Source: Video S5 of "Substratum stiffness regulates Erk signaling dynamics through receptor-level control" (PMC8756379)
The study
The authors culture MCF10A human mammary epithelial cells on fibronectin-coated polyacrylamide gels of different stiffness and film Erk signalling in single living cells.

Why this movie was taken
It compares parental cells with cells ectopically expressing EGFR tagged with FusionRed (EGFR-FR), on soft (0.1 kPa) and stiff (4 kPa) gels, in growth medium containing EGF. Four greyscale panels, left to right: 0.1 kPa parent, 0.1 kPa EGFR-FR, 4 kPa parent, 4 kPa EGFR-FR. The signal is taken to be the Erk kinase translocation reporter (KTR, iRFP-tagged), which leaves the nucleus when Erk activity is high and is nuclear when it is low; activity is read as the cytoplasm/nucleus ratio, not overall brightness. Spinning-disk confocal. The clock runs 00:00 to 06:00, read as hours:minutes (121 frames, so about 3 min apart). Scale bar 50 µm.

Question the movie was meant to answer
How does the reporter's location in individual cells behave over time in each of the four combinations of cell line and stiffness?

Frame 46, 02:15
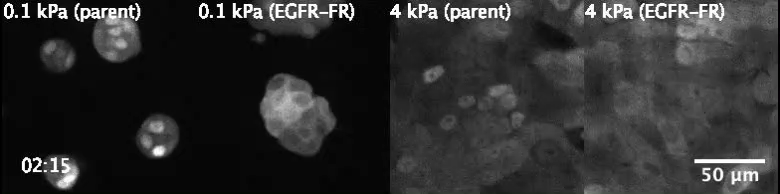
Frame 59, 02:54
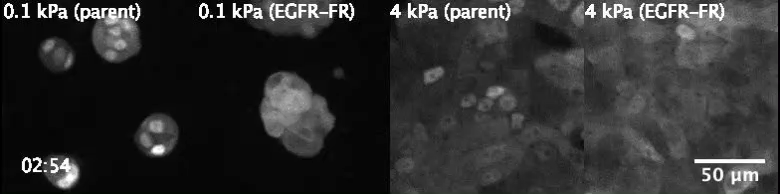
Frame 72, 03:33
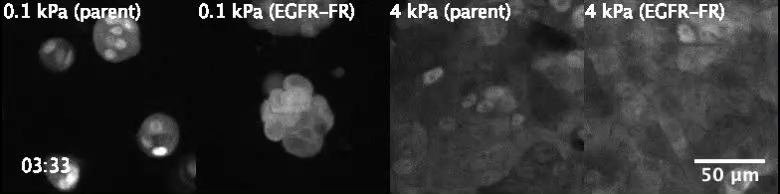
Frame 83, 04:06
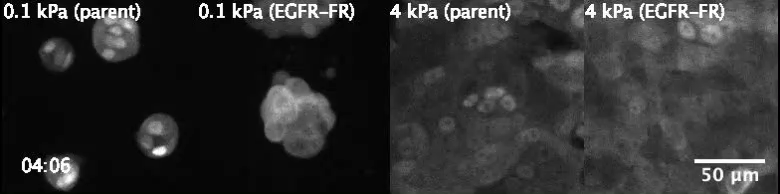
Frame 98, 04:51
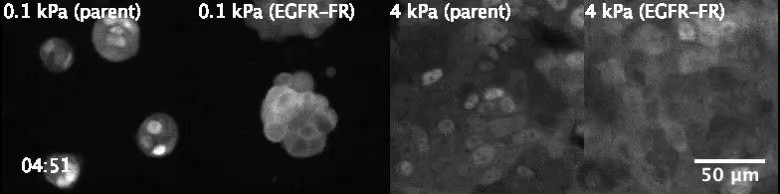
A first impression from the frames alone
KTR exclusion deepens just before the nucleus disappears, in three cells of one cluster. Seen: the central nucleus darkens from about 02:15 and is sharply dark inside a bright rim at 02:33, then gone at 02:42. A top cell repeats this (dark at 04:15-04:27, gone by 04:36). The lower-left cell has a dark nucleus at 05:18 and is an even sphere by 05:33. Known: KTR export reports Erk, but the original ERK KTR also has CDK1-inhibitor-sensitive cross-talk. Inference: either a G2/M Erk rise in high-EGFR cells or mitotic kinase acting on the reporter. If it is cross-talk, part of the apparent high Erk in this condition is a cell-cycle signal, which bears on the comparison the movie was made for.

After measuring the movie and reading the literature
Erk reporter leaves the nucleus before cell division
In the minutes before most of the dividing cells seen here lost their nuclear outline, the Erk activity reporter was pushed further out of the nucleus, including in cells not given extra EGFR; this fits a known side-reaction of the reporter to the division kinase Cdk1, which was not tested here.

No test in these files identifies the kinase: there are no inhibitor-treated mitoses, no mutated reporter, no DNA marker, and I found no mitosis in a low-Erk cell. The cause below is inferred.

What is seen is a short further loss of reporter from the nucleus before the nucleus disappears. In the soft EGFR-FR cluster, 2 of the 3 named cells show it clearly: the central cell (cytoplasm/nucleus ratio 1.24 to 1.56) and the lower-left cell (1.16 to 1.39). The top cell is weak. A fourth nucleus, missed by the first reader, is ambiguous. Two interphase nuclei in the cluster rise by at most 0.12.

The other movies show that extra EGFR is not needed. On glass, two cells without added receptor rise from 1.16 to 1.98 and from 1.51 to 2.74; part of the first rise is recovery from a dip. A third, already strongly excluded, rises only from about 1.75-1.8 to 2.16. In the OptoSOS movie, under continuous light, one dividing cell on 4 kPa rises from about 1.5 to 2.27 and relaxes before its nucleus is lost, while most other tracked nuclei stay steady. In all, 5 of 8 events are clear; the set was chosen by eye and by finders, so this is not a rate.

One control counts against a special mechanism. On glass, two apparently interphase nuclei darken by 0.35 and 0.56 without disappearing in the frames shown, against 0.54 and 0.72 for the clear mitoses by the same score. Size alone does not distinguish a mitotic signal from an Erk pulse; timing does the work.

The nearest opened paper, PMC7615346, shows that the original reporter responds to Cdk1 and cites late-G2 Cdk1-dependent activity in human colorectal cells. I put Cdk1 cross-talk at about 70% and a real or coincident Erk rise at about 20%.

The source paper does not mention this in the passages searched, and Figures 1, 3, 6 and S5 are not aligned to division. Since a pulse is a 20% rise and dividing cells are not stated to be excluded, a mitotic entry might be counted as a pulse; smoothing would blunt it. A rise of minutes is unlikely to explain mean ratio doubling from about 0.5 to 1.05 over six hours. The finding is a known reporter caution, seen in another cell type.

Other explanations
1. True short Erk rise at G2/M, or a coincident Erk pulse (about 20%). For: of 45 glass seeds kept, 8 rise by at least 0.4; by eye several are gaps or the dividing cells themselves, but seed (1094,71), +0.56, and seed (1054,90), +0.35, look like interphase nuclei that darken without disappearing in the frames shown. The same score for the two clear glass mitoses is 0.54 and 0.72, so amplitude alone does not separate them. PMC9613772 finds higher ERK in S-G2 of MCF10A cells that divide. Against: timing just before loss of the nucleus in 5 of 8; in S3, the dividing cell (1.48 -> 2.26) stands out from the other 16 seeds, most within about 0.2 apart from one that declines and one jumping 1.33 -> 1.08 -> 1.32. A Cdk1-insensitive reporter falls before mitosis in zebrafish embryos. Light-driven Ras does not strictly clamp Erk.
2. High-EGFR-specific Erk rise (under 3%). Against: 3 of 3 glass cells and the OptoSOS cell, without EGFR-FR, rise to some degree.
3. Rounding or focus (about 6%). For: rim brightens in the central cell. Against: cytoplasm flat in the lower-left and second glass cell while the nucleus darkens; S3 exclusion relaxes before the nucleus is lost.
4. Chromatin condensation displacing the reporter (low; not tested). Non-phosphorylatable and phospho-mimetic versions did not relocate 2-3 min before mitosis in embryos.
5. Tracking artefact (about 1% for the clear events): visible by eye.

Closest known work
PMC7615346 (opened by passages) is nearest. Same: original Erk-KTR gives apparent Erk activity from Cdk1; it cites the same problem in late G2 in human colorectal cancer cells. Different: zebrafish and Drosophila embryos; its improved reporter falls before mitosis. Left as new: only the single-cell time course in MCF10A on glass, 4 kPa and 0.1 kPa, without proof of the kinase. The cited colorectal study was searched for four times and not found, so it is known only through this paper.
PMC9613772 (opened by passages): MCF10A, higher ERK and Akt in S-G2 of cells that divide, over hours; no alignment to envelope breakdown in the passages read.
PMC8918804 (searched for mitosis and CDK1, no match): ERK pulses in mouse ES cells.
PMC11871455 (not opened).

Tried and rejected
A check tracking drifted to background; discarded. Top-left ratio in a check unusable (rim left the cluster); remeasured in a check, ambiguous. Finders in checks returned mostly clock digits, gaps and background; the EGF-dose candidates were background or the EGF response. Coarse montages for a mitosis in a low-Erk cell found none. The 40 glass controls in a check include gap failures (ratios up to 13); a check reran 53 seeds, kept 45 (median rise 0.19, 90th percentile 0.55, max 1.79). Its largest values include gaps and dividing cells, so it is not a clean null. It also led to the third glass mitosis.

